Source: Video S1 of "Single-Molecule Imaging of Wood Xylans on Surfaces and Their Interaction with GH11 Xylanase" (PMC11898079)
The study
The authors use high-speed atomic force microscopy (HS-AFM) in liquid to image xylan, a wood hemicellulose, extracted from birch and beech. They compare xylan on negatively charged bare mica and on APTES-treated (weakly cationic) mica, and test what a xylan-cutting enzyme does to it.

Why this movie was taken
It is part of the basic description of birchwood xylan on bare mica, with no enzyme added. Xylan dissolved in DMSO was placed on mica for 10 min, rinsed, and imaged in 100 mM sodium phosphate buffer, pH 6, in tapping mode. There are no cells and no fluorescent labels: colour is height, from black (0 nm) to white (about 4 nm), as on the colour bar. Single panel, about 250 × 250 nm, axes in nm. The printed clock runs from 0 to 24.75 s.

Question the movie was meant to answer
How does birchwood xylan lie on bare mica, and does its shape or position change over time during scanning?

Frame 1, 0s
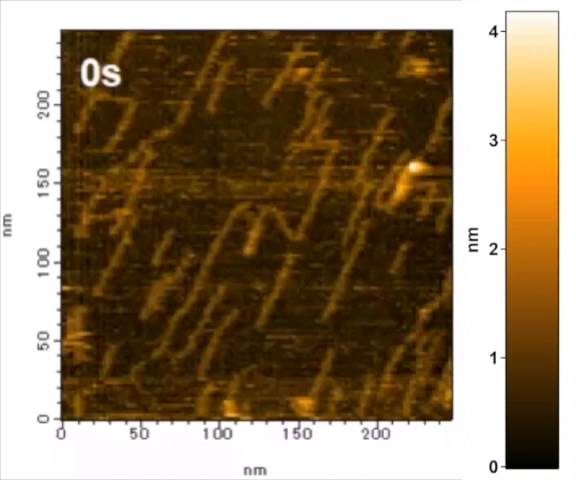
Xylan is a wood hemicellulose, a chain of β-1,4-linked xylose that in birch carries scattered, negatively charged methylglucuronic acid groups. In the wall most of it flattens into a twofold ribbon along cellulose microfibrils (PMC5187587). Here bare mica replaces that partner, and with no enzyme present the movie tests whether adsorbed xylan holds its shape and place.

At the start the xylan is already adsorbed, mostly as separate, extended strands tens of nanometres to about 100 nm long. They stand roughly 0.4 to 0.9 nm above the mica, which fits single chains or very thin bundles lying flat; at about 0.5 nm per xylose, 100 nm would be some 200 residues, or several chains end to end. Most strands share one steep orientation, roughly 60 to 70° from the scan lines, and one near the centre bends sharply into a zigzag before resuming it. This suggests that the mica lattice guides the chains, probably through many weak contacts that outweigh repulsion between like charges. Rinsing flow could also align them, but explains the sharp bends less well; dragging along the tip's horizontal scan lines would not give this angle.

A few taller lumps, one about 3.2 nm above the mica, are probably xylan aggregates. One frame cannot show whether any of this moves.

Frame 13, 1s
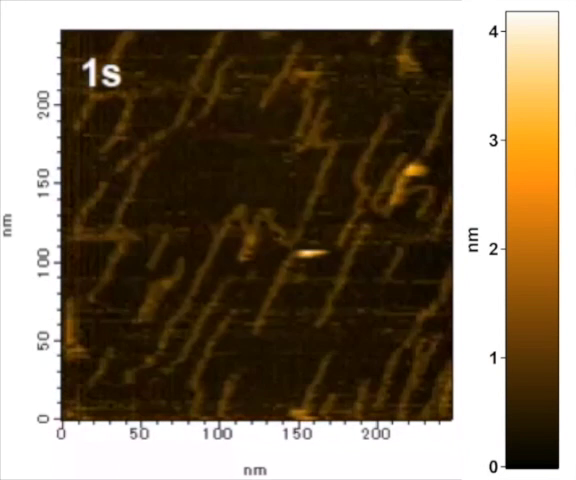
Most of the xylan holds its place and shape over this first second, so it is bound firmly enough to survive repeated tapping. The long steep strands persist, and nearly all shift together by only 2 to 3 nm, which is stage drift, not sliding. The central zigzag also survives, so its bends are probably held by surface contacts.

Local segments are looser. At the left edge, the cross-link between two strands moves about 13 nm along them by 0.5 s and stays there, probably because a loosely held chain peeled off and re-bound nearby. In the upper left, the bent end of a short strand already touches its longer neighbour at 0 s and keeps that link, though it is faint in some scans. Just below, the long strand's tail first runs into the strand beneath it and by 1 s lies separately beside it, so probably two chains meet here and can part. Tip pushing could do the same.

A tall streak beside the upper end of the strand below the zigzag comes and goes between scans, fitting a loosely tethered fragment or a tip disturbance. The general dimming includes the mica, so it is not chain thinning.

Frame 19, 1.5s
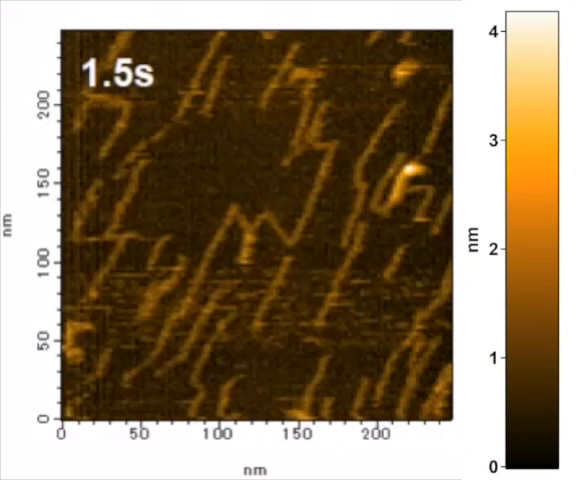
Xylan backbones stay pinned over this half second, while free ends and junctions keep rearranging. At the centre the tall streak has gone, leaving a plain gap of roughly 8 nm between the zigzag's lower corner and the strand below it. That gap was already there in the first scans, so the two are probably separate chains whose ends come close here, and no chain has broken. The streak may have been a loose end or bound fragment that lay down or left.

The zigzag now reads as straight limbs joined by sharp corners, alternating between two directions roughly 60° apart. That supports guidance by mica's near-hexagonal lattice and is hard to explain by rinsing flow alone. Above it, a segment about 20 nm long extends from the tangled cluster, parallel to its neighbours and present in successive scans, probably a loose end that settled into the favoured direction.

The bent end in the upper left is still joined to its neighbour, so that contact has held in most scans so far. The left-edge aggregate changes outline between scans, consistent with loosely bound xylan.

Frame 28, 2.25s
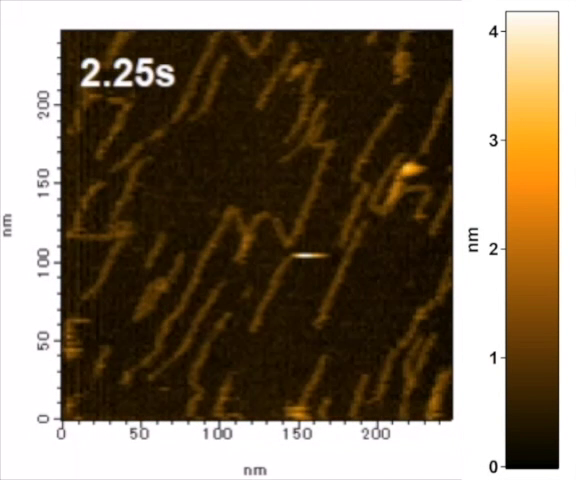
Xylan can shift a bend without letting go, as well as moving its ends. At the top, a V-shaped bend at the field edge slides about 9 nm down into view between 1.75 and 2.25 s, while the strands around it stay within a nanometre, so this is not stage drift. Probably a corner migrates as contacts break on one side and re-form on the other.

Below the zigzag, a streak about 3.5 nm tall and some 20 nm wide extends sideways from the lower strand's upper end. It is only about 3 nm thick along the slow scan axis, so whatever the tip met was there for milliseconds, probably a loose end or passing fragment, although a brief tip-tracking fault is possible. The gap to the zigzag stays open and both chains stay in place.

The zigzag's second peak becomes rounder, so not every bend is locked to a lattice direction. The tangle above thickens into a hook, then spreads into lower, thinner strands with a curved tail, as expected for overlapping chains with few mica contacts. The upper-right aggregate shrinks and then reappears with a different orientation. The bent end in the upper left is now broken and faint, so it probably attaches only intermittently.

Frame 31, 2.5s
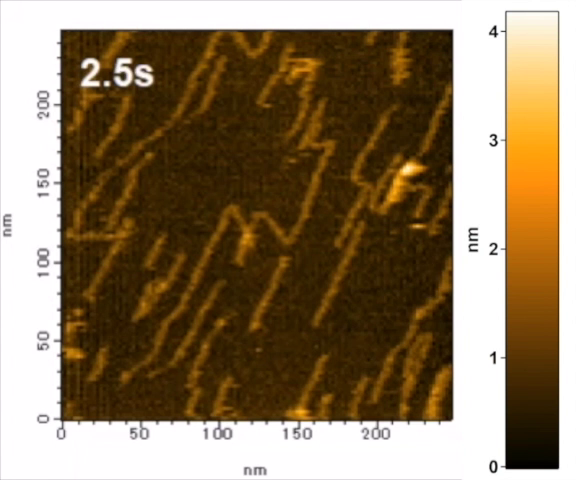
Xylan is settling locally between neighbours while its backbones stay put. In the upper left, the long strand's lower tail now runs into the short strand beyond it, closing a gap of several nanometres to make one nearly continuous path. Probably a loose end or undetected mobile segment has adsorbed there; one scan cannot tell whether this is one chain or two meeting ends. The bent end just above is no longer visible, leaving its strand straight, which supports intermittent attachment.

At the centre, the tall streak is gone and the gap of about 8 nm is plain again, with both strands unmoved. This strengthens the case for two chains with a transient visitor beside the lower one's end. The zigzag's second peak is a little more angular, so its rounding was probably a brief fluctuation. The V at the top keeps its new place.

The tangle's curved tail has shrunk to faint, broken traces, probably because it lifted or moved faster than the scan, while the tangle's upper part looks thicker and streaky. The mica brightens too, so the general gain is not added xylan height.

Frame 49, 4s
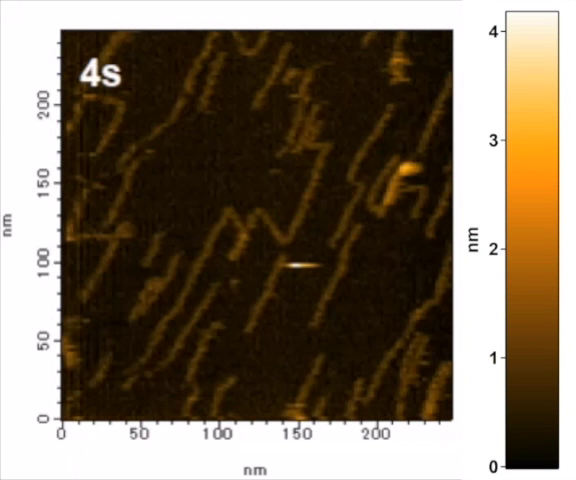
Xylan keeps testing contacts at its loose segments while the main backbones stay bound. In the upper left, the near-continuous path lasts less than half a second. The long strand's tail loses its lower stretch, leaving only scattered traces there, then turns more steeply and by 4 s lies against the neighbouring strand's upper end. Probably the segment bridging the gap peeled off and the tail found new contacts on the mica, so the earlier settling was brief. Above it, the bent end reaches its neighbour again at 2.75 s, mostly stops short of it from 3 to 3.75 s, and reaches it once more at 4 s.

At 3.5 s, the zigzag's first descending limb briefly loses its contact with the short stub, while the stub runs straight up to the second peak; the original shape then returns. The zigzag may therefore be two touching chains, although this rests on one scan.

The tangle's thick hook thins into finer strands. A scan-line-thin streak reappears beside the lower strand's upper end; its recurrence favours a tethered loose end over a passing fragment, though tip error remains possible. The final dimming includes the mica.

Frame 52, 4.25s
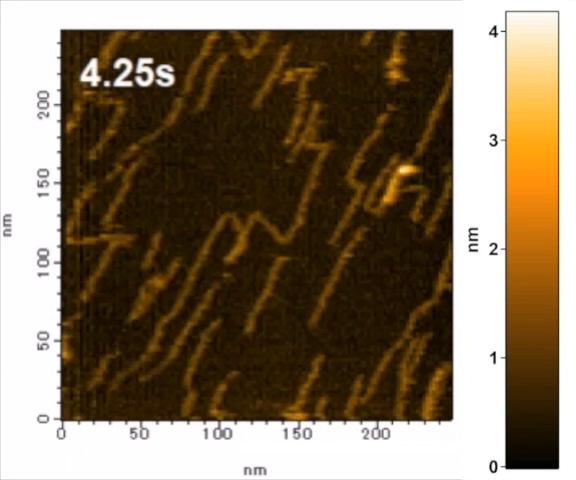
Xylan's loose segments swap contacts again within a single scan, while the backbones stay bound. In the upper left, the long strand's tail leaves its neighbour's upper end and stretches back along its earlier path, almost to the short strand at the edge, and the neighbour's tip is again distinct beside it. The tail therefore probably hops between a few favoured sites on the mica, and the earlier peeling was reversible. The bent end above it fades into broken traces, again fitting intermittent binding.

The tangle resolves into fewer, more parallel strands below a flat cap, as if some loops have found the favoured direction, though one scan cannot show whether this lasts.

In the zigzag, the stub runs nearly straight into the second peak while the first peak rounds off but stays in contact. This modestly supports two touching chains. The tall streak is gone, leaving a short hook on the lower strand's upper end, consistent with a tethered end. The overall brightening includes the mica.

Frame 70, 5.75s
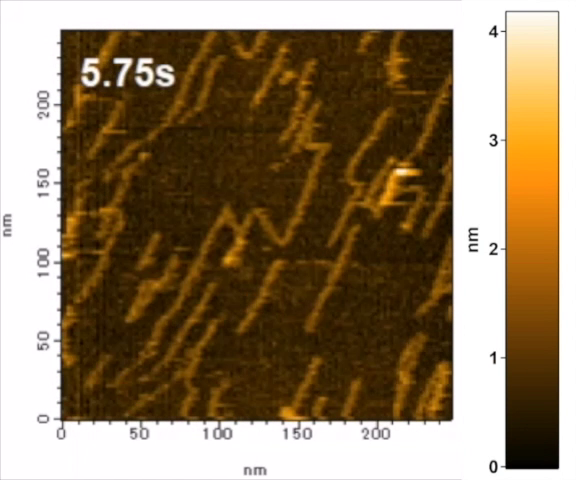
Xylan loses and gains whole segments here, tens of nanometres long, while most backbones stay bound. Near the lower right, a narrow gap opens near the elbow of the bent strand at 4.75 s, and by 5 s the roughly 65 nm below it has gone as one piece, while its upper part stays in place. The missing piece has not returned by 5.75 s. It probably lifted off at a junction between chains, or joined the adjacent pair of strands, which now looks like one thicker strand. With no enzyme present, cutting is not the cause, though tip damage is possible.

Near the lower left, extra segments and a diagonal tail appear from 5 s, the same scan in which the lower-right piece is lost. They are probably mobile xylan binding to the mica, perhaps including shed material, but nothing traces one to the other.

At the left edge, the cross-link shifts about 15 nm along its strands by 4.75 s, back to where it lay in the first scans, then stays and gains a loop. Its neighbours now nearly join end to end. Probably a loosely held chain re-binds at one of two favoured sites.

The zigzag keeps its shape. The tangle's faint lower tail returns, so its tidier arrangement did not last.

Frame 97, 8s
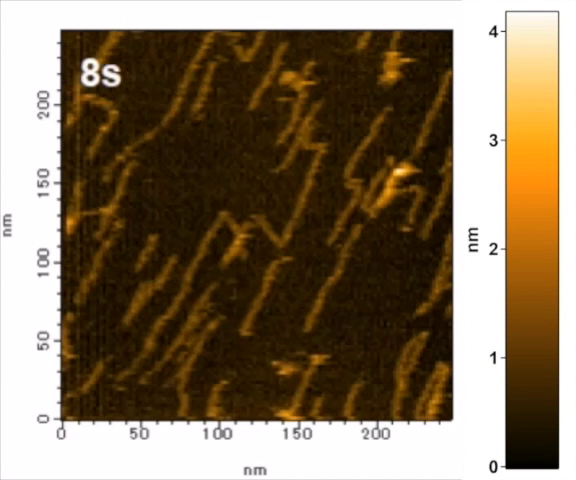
Xylan's loose segments keep revisiting contact sites they used before, while most backbones stay bound. In the upper left, the long strand's tail stretches out almost to the edge strand at 6.25 to 6.5 s, then by 7.75 to 8 s turns down against its neighbour's tip. This repeat strengthens the idea of a few favoured sites. Beside it, the short strand's upper end repeatedly bends over to the edge strand, forming a clear hook at 8 s.

At the centre, the loose material at the lower strand's upper end shows itself at 7 s as thin loops reaching sideways toward the next strand, and at 7.25 s it bridges up to the zigzag's corner; both links are gone by 7.75 s. That fits a tethered end searching the mica. At 7.5 s the zigzag's first peak seems to vanish, but full-width tip disturbances cross that scan and the shape is back by 8 s.

Near the lower left, extra segments crowd between the two parallel strands from 6.75 s while the diagonal tail comes and goes. A taller mass sits at the thick lower-right strand's upper end from 6.5 to 7.25 s and then leaves; at 7.75 s a compact lump lies on open mica nearby, so this is probably mobile aggregate. The tangle's tail now lies straighter, along the favoured direction.

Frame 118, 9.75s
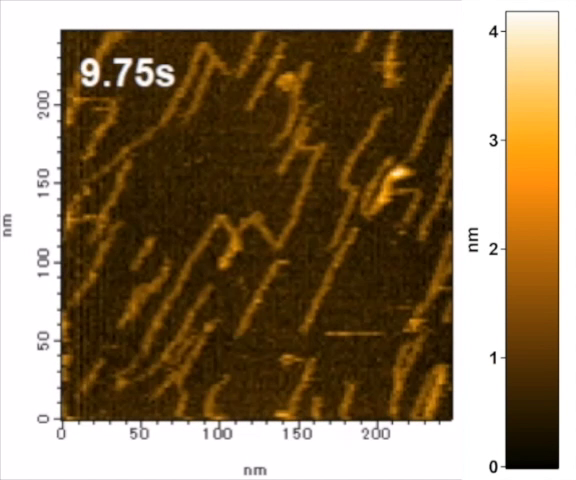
Xylan again shifts a bent segment sideways without losing its binding. At the top, the V-shaped bend that stepped down near 2 s moves about 10 nm further between 8.5 and 8.75 s, while the straight strand beside it stays put, so this is not stage drift. The long strand's upper end now shows a peak that joins the V, a link that probably lay beyond the field edge before, and the descending limb touches the short parallel strand. The V's far limb is briefly missing at 9.25 s, but the new arrangement otherwise persists to 9.75 s, and the limbs keep their directions. Probably a corner migrates as contacts break on one side and re-form on the other, so the chain steps between favoured lattice lines; a push from the tip could have triggered it.

The upper-left tail leaves its neighbour's tip by 8.25 s and mostly follows the path toward the edge strand, reaching it again at 9.75 s. The zigzag's second peak rounds into an arch, then sharpens by 8.75 s, another reversible fluctuation. The tangle swells, leans toward its neighbour, then thins to a cap with a curved strand. Elsewhere, most backbones hold.

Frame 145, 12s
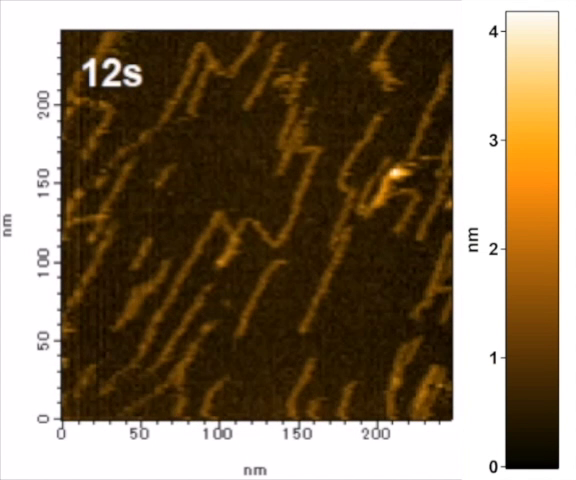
A new xylan segment binds to open mica here, well away from its neighbours. Nothing lies below the upper-left strand at 9.75 s; at 10 s a short, hooked piece with streaks above it appears there, and by 10.5 s it has straightened into the favoured direction. It stays to 12 s at about 15 to 20 nm, roughly 30 to 40 xylose residues, briefly looking longer at 11.25 s. It is probably a short chain or fragment arriving from the liquid, or one shed by another strand. Because it aligns long after rinsing, it strengthens the case for lattice guidance over rinsing flow.

Loose xylan also visits without staying. A compact lump at the lower end of the right-edge strand at 9.75 s becomes faint loops beside that strand at 10 s and is gone by 10.25 s.

Near the lower left, the segments bridging the parallel strands thin out from about 11.5 s. By 12 s the strands stand apart and diagonal tails run from their lower ends, so the mobile pieces probably moved between these sites, as suggested earlier.

The shifted V at the top keeps its new place, so that step was lasting. The zigzag and most backbones hold.

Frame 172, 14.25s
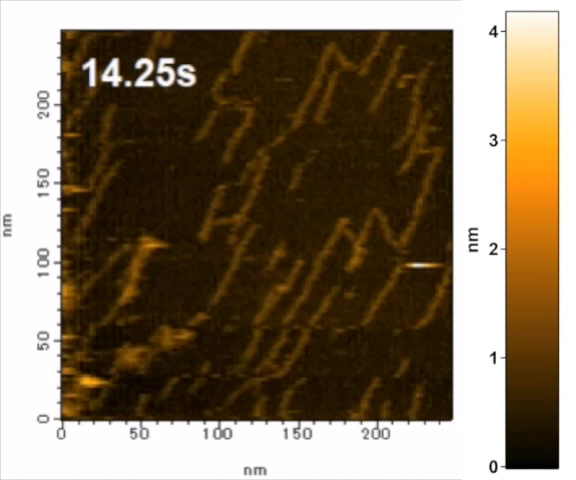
The xylan pattern has not slid. The scan window moves during the 14 and 14.25 s scans, so every strand shifts together by about 80 nm and keeps its neighbours. The newly viewed mica carries strands in the same steep direction although it was outside the earlier scans, which further weakens tip dragging as the cause of alignment. Taller lumps there are probably aggregates, but the window was still moving under that part of the scan, so their blur says nothing yet about how firmly they are held.

The tall streak moves with the lower strand's upper end, so it belongs to the sample there; this favours a tethered loose end over a random tip fault. The upper-left hook now visibly joins a longer strand that had been mostly cut off by the field edge.

Before the shift, the upper-right aggregate shrinks at 13 s and is gone by 13.5 s. A small patch appears about 40 nm away, just above the tall aggregate, at 13.25 to 13.5 s and remains there, so part of the material probably moved there, by diffusion or tip sweeping. The V's descending limb touches the short parallel strand at 13.5 to 13.75 s, then separates. At 14 s the zigzag's second peak sharpens and rises above the first, again a movable corner. The recently bound short segment remains.

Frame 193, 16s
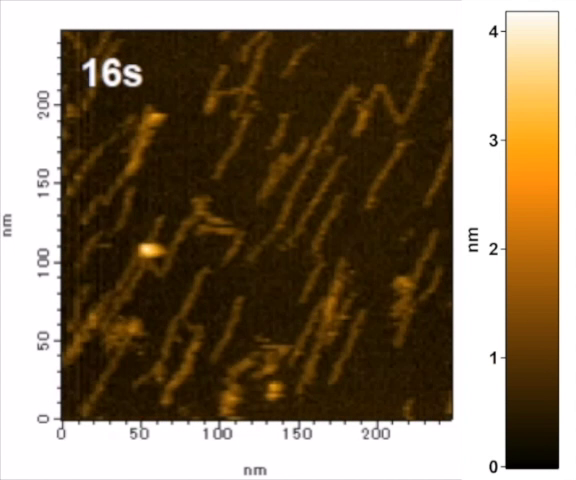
Loose xylan collapses onto a chain here while the surrounding pattern stays bound. Near the left, an aggregate with streaks around it first spans two lobes. By 15 s one lobe is gone and a small knot remains on a strand that continues down from it, and by 16 s an arm hooks out from the knot. Probably loops that were off the surface lay down along the mica or partly detached; tip sweeping is also possible.

The recently bound short segment stretches into a shallower diagonal at 15 s, then shortens again by 15.25 to 15.5 s, so it probably pivots about one held contact. At 16 s the zigzag's first descending limb is much reduced and the stub runs straight into the second peak, as at 3.5 s, which again favours touching chains.

The window moves once more by about 80 nm, within the 15.75 s scan, so that scan's stretched strands are not chain changes. The move exposes more strands with the same alignment. The tallest lump, near 4 nm on the height scale and about 3.3 nm above the mica, keeps its place relative to the tall aggregate above it across the shift, so some aggregates are firmly held.

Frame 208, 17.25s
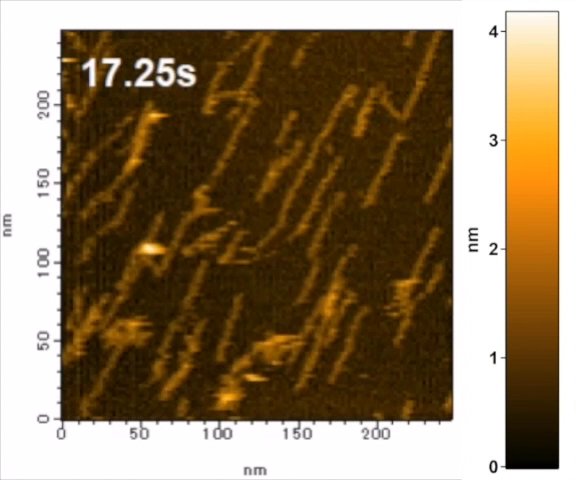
Loose xylan tethered to a bound chain keeps searching the surrounding mica here, while the backbones again hold. Near the left, the arm hooked out from the knot disappears at 16.25 s and returns shorter at 16.5 s. Streaks then appear on both sides of the strand, and by 17.25 s a broken patch lies between the knot and the short segment beside it. The knot and its strand barely move, so probably a loop or end swings about a held point faster than the scan can trace; tip sweeping may assist.

The zigzag's first descending limb returns at 16.25 s. At 16.5 s it is detached again: the stub runs straight into the second peak and its lower end reaches across to the first ascending limb. The shape recovers by 16.75 s, and at 17.25 s the limb is lost once more. Repeated exchange and recovery strengthens the case for touching chains.

At the bottom, a small lump moves about 15 nm and flattens, while the curved xylan above it thickens, fitting weakly held aggregate. The 4 nm lump stays fixed, so aggregates differ in how firmly they are held.

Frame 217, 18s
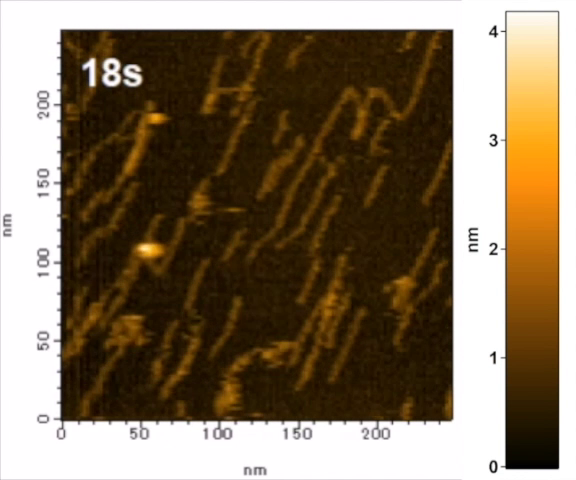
Xylan sheds loose loops here, and bound chains are left clearer beneath them. At the bottom, the curved xylan opens into a ring at 17.5 s. By 17.75 s the ring has gone and a tall lump sits at the field edge; by 18 s that too is gone, leaving mainly one thinner curved strand running from the low aggregate. A loop probably lifted or balled up and then left, perhaps pushed by the tip.

Near the left, the broken patch beside the knot thins into streaks and disappears by 17.75 s while the knot broadens, as if the searching loop folded back onto its held point. A thin streak at 18 s suggests it remains mobile. The recently bound short segment breaks into scattered, shallow traces at 17.5 s and re-forms by 17.75 s, so even this aligned piece is loosely held.

The zigzag's first descending limb is back by 17.5 s and stays, though both peaks are rounded. Below it, the lower strand's upper 20 nm or so appears displaced by about 13 nm toward the zigzag at 18 s, leaving a gap while the rest stays put. That fits a weakly held end swapping contacts, or tip breakage, but it rests on one scan.

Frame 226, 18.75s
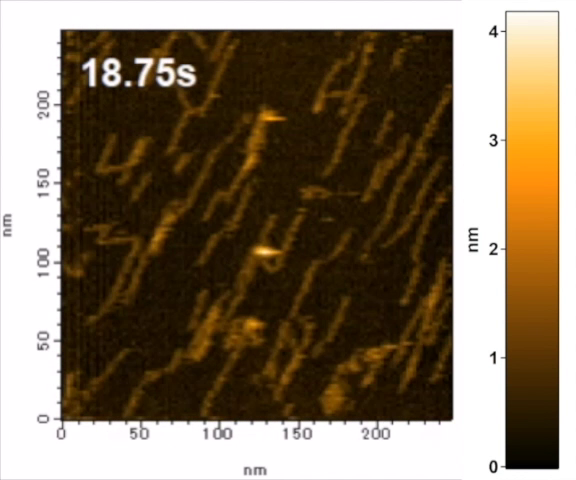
A whole xylan strand changes place here, beyond the usual exchange at ends and loops. At 18 s only the upper piece of the strand below the zigzag had moved; by 18.25 s the rest has followed, and the strand now lies about 12 to 19 nm to the side, its lower end reaching the neighbouring strand, while the zigzag and the parallel strands stay put. Probably it let go in stages from its loose upper end and re-bound on a nearby line, roughly along the favoured direction; a tip push could have started it. The displaced strand then leaves view, so how long it stays is unknown.

The scan window moves about 70 nm within the 18.5 s scan, so that scan's arched and broken strands are not chain bending. The newly exposed mica again carries mostly steep strands, with a few sharp elbows and junctions, so lattice-guided binding looks general.

The knot shrinks by 18.25 s and by 18.75 s is a low, flattened patch with a streak beside it, probably because its loop spread out, partly lifted or was swept by the tip. Near the bottom, extra streaks and a side branch reappear under the curved strand, so its clearing was incomplete. The cross-link and the 4 nm lump keep their positions among their neighbours.

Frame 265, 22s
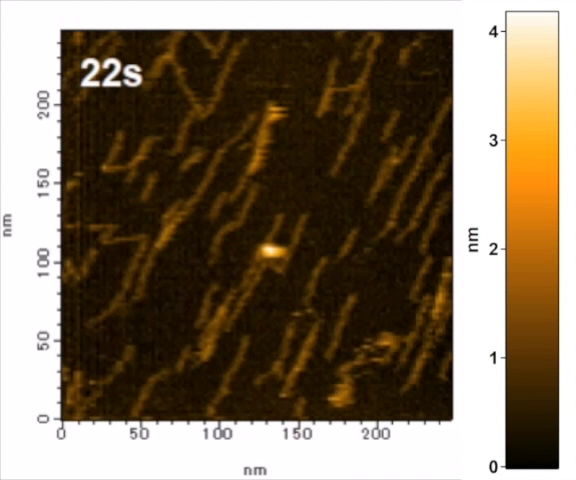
Two loose xylan masses clear from bound chains here, while the chains beneath and around them stay in place. The former knot first spreads as a streaky patch, then lies along the strand below it with thin arms reaching sideways, clearest at 20.25 s. At 20.75 s that strand has a longer, bent upper end. By 21.5 s the material is a diffuse patch beside the strand, and by 21.75 s it is gone, leaving bare mica above the strand, which is again as short as at 18.75 s. Probably its loop repeatedly bound along the chain's path, then lifted away or was swept off by the tip, so the held point was not lasting.

Lower down, a swollen patch beside a thick strand lasts through 20.25 s but is absent at 20.5 s, and a clean, straight strand now ends there. Both losses suggest that many-contact chains outlast poorly attached loops.

The 4 nm lump stays put. The lower-right aggregate changes shape from scan to scan without leaving, so it is mobile but still anchored.

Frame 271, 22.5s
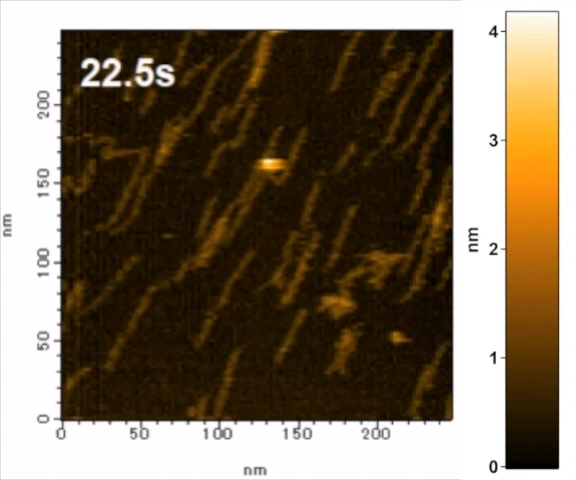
The xylan pattern stays bound while the scan window moves again, by about 55 nm in all; the move begins within the 22.25 s scan, so the stretched, broken strands in its upper part are not chain changes. The 4 nm lump keeps its place among the surrounding strands, and most newly exposed chains again follow the steep direction.

Local mobility continues. At the left, one member of a close parallel pair loses its shallow lower tail, roughly 15 to 20 nm, by 22.25 s, and its lower end curls toward its partner's; a short piece of the tail is visible again at 22.5 s. Probably the weakly held end peeled off, partly bound along the pair, and began to return. Just below, a diagonal segment that was bent and patchy at 22 s becomes a nearly continuous strand about 50 nm long by 22.5 s, as a mobile part re-binds.

The lower-right aggregate flattens from a tall lump and streaky arm into lower, irregular patches, which stay near their earlier sites. This supports loose loops spreading around anchored points, although tip pushing remains possible. Separate compact patches in the newly viewed area are probably further aggregates.

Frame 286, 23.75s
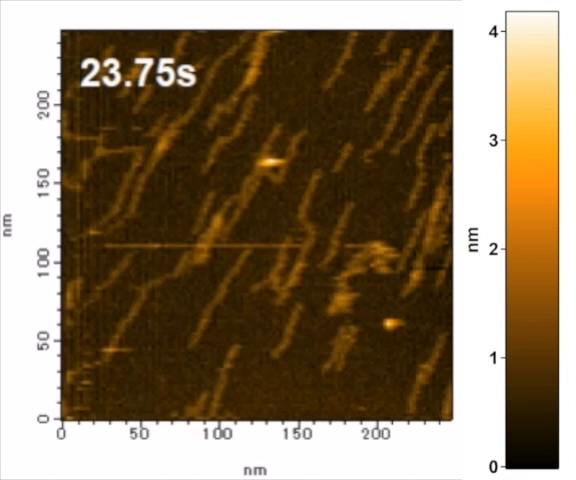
Xylan ends at a three-way meeting point rearrange from a loose loop into an elbow contact. Near the centre, the pair of parallel strands first carries streaks, then a small loop, at its upper end, close to the strand above. By 23.5 s the upper strand touches an arch that joins both members of the pair, and at 23.75 s it runs through a sharp elbow into the right-hand member alone. The left-hand member now looks shorter. Probably a mobile loop or end found mica contacts that bridge the gap, though whether this is one chain or two touching ends is unclear, and the elbow rests on one scan.

The lower-right aggregate draws out into a curved arm linking its patches, without leaving, which again fits loops anchored at several points. The small compact lump beside it creeps several nanometres, more than the neighbouring strands' drift, and becomes taller, so it is probably weakly held.

At the left, the diagonal segment's lower half is patchy again, so its continuous form was temporary. Most backbones and the 4 nm lump hold; the thin line across the field is a tip disturbance, not a chain.

